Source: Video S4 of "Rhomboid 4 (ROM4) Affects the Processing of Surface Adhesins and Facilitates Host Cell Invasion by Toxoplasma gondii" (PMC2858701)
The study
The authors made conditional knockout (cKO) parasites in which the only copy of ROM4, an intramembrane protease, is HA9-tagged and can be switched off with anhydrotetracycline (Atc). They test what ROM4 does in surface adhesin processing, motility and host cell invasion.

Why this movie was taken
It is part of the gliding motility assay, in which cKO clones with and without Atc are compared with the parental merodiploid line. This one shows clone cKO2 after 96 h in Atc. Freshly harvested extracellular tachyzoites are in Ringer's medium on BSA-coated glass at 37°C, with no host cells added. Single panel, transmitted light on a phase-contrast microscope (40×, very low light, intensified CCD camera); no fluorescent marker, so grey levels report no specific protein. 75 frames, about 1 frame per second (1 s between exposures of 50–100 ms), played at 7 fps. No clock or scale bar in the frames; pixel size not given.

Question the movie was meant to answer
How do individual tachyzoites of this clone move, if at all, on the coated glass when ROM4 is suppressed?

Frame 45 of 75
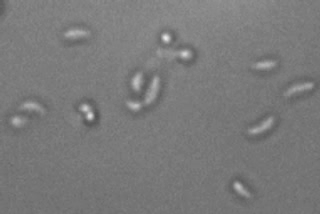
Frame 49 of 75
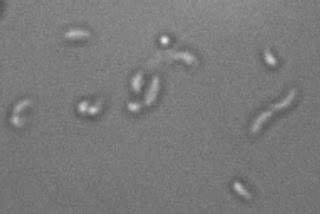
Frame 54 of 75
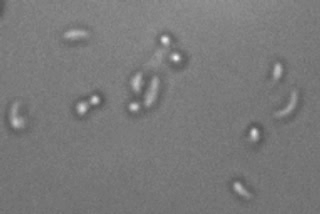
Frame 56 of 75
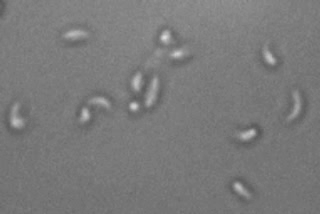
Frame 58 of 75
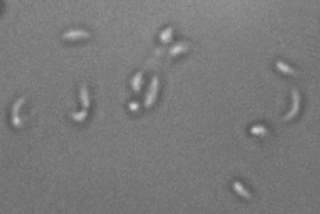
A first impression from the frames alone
One tachyzoite seems to shuttle back and forth along the same short arc while flat, so its gliding may reverse. Seen: between about frames 45 and 51 the flat crescent slides along its curve until one end meets the compact neighbour. By frames 58-61 it has slid back along nearly the same arc by about a third of a body length. Around frames 72-75 it moves toward the neighbour again. In the sampled frames from 49 to 61 it stays flat with its concavity on the same side, so no flip is visible between the two directions. The notes record these moves separately but never join them. Established: tachyzoite gliding is normally apical end first and rarely reverses, while back-and-forth movement over one adhesion site is described in Plasmodium sporozoites as patch gliding. Inference: a patch of uncleaved adhesin could be carried to and fro under the cell, or an elastic tether could pull it back when the motor lets go. Polarity is invisible, and the resting neighbour could also act as a spring or sticky stop.

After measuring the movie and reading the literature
One twirling-class Toxoplasma cell glides, backs up, returns
One Toxoplasma parasite, in a clone with the surface protease ROM4 switched off, slid one way along its curve, backed away by roughly three quarters of its length without visibly turning over, and slid back again; whether losing ROM4 caused this was not tested.

Tests that would decide the cause (an apical marker, labelled adhesin, faster imaging, reversal rates with and without Atc) cannot be run on these films, and the nearest comparison between movies does not favour a ROM4-specific effect. What follows is one cell.

Toxoplasma tachyzoites normally glide apical end first. In the ROM4-suppressed clone, one crescent slides along its curve from frame 45 to about 56 until one end overlaps a compact neighbour. From 57 to 61 its free tip withdraws about 17-19 px, roughly three quarters of a body length, part of it rotation, and a gap opens. It rests to 68, then moves 11 px back by 73. Where it is cleanly separated, the concavity stays on one side and no lifted image appears; drift is below 1 px. The first reader's back-and-forth is therefore confirmed, but the retreat is larger and straighter and does not retrace the arc. Overlap at 49-59 hides one end, so a brief tilt then is not excluded.

Polarity is inferred. One untreated circular glider runs counter-clockwise, as both approaches here do; the retreat is opposite. But pooled flat steps show no fixed sense, this same cell moved clockwise while flat earlier, and the heavier-end test is weak because a static tilted cell scores higher. Forward, backward, forward is the likely order, not a shown one.

Pivoting on the neighbour fails, since the near end withdraws. The neighbour yields only about 2 px at 53-56 and retreat continues after separation, though the neighbour was displaced 3-5 px earlier. Recoil of a tether is possible; the uneven steps do not look like one decaying recoil, but 1 s sampling cannot settle it. I favour patch or pendulum gliding.

No other movie (0 of 3) has the full sequence, and eight further survey hits proved to be resting, slowly rocking, merged or twirling cells. An untreated cell that rocks and jumps scored nearly as high as the target (9.6 against 9.7 px). Untreated clones also carry raised surface MIC2.

The paper scores helical, circular and twirling only. Fig. 5A merges this field and puts a 'T' by this cell's track, which hides the reversal. Whether other twirling tracks hide the same was not counted.

The movement is known: back-and-forth gliding in Toxoplasma and pendulum movement in sporozoites with uncleavable TRAP sites. New is only a single instance in a ROM4-suppressed culture; later rhomboid knockout work could not be opened.

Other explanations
(1) Passive recoil of an elastic tether or slip on detachment, about 20%: for, the cell stops abruptly and the authors infer that suppressed cells cannot break attachment; against, steps of about 6.4, 1, 4.4 and 5.8 px do not decay and the new position holds for 7 s. One-second sampling cannot decide. (2) Push-off from, or stickiness to, the neighbour, about 12% as main cause: for, overlap at 49-59 and elastic-looking displacement of the neighbour by 3-5 px at 32-33; against, the outline gives only about 2 px at 53-56 and retreat continues after separation (60-61). (3) Unseen tilt, flip or end swap between frames or during overlap, about 8%: against, same concavity and graded positions; the end-asymmetry test is weak. (4) Simple pivoting on the neighbour-facing end: rejected as sole cause, though rotation contributes. (5) Drift, splice, focus: rejected.

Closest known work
Nearest: PMC3406075 (opened, passages): P. berghei sporozoites with TRAP rhomboid-site mutations make pendulum movements, a third of a circle and back. Same: impaired rhomboid shedding of a TRAP-family adhesin plus to-and-fro movement. Differs: sporozoite, mutated substrate rather than protease. PMC11631758 (opened, passages): back-and-forth patch/pendulum gliding of Toxoplasma tachyzoites, including one cell switching between it, helical gliding and twirling; conditions named are ADF knockout, actin stabilisers, TRAP and actin mutants. Same: organism and movement. Differs: no rhomboid case in the article text; its Supplementary Table 1 was not available to me. PMC9436145 (opened, passages): pcr2 knockout tachyzoites slide backward during egress; other gene and setting. PMC5242020 (opened, passages): nothing comparable found. PMC2858701: source. The 2014 rhomboid knockout work could not be found or opened. What is left as new: only that one such movement occurs in a ROM4-suppressed Toxoplasma culture and sits inside a track labelled twirling.

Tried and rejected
Circle-fit kymograph failed because the positions share no common circle. Pooled clockwise/counter-clockwise counts are mixed in every movie and not informative: S4 25/36, S1 28/22, S2 38/17, S3 16/26; they do not support a general counter-clockwise rule for flat steps. Other survey hits viewed and rejected as reversing glides. End-asymmetry as polarity proxy is weak. Neighbour subtraction unreliable at 51-56. Flat clockwise motion at 33-38 could not be assigned forward or backward.

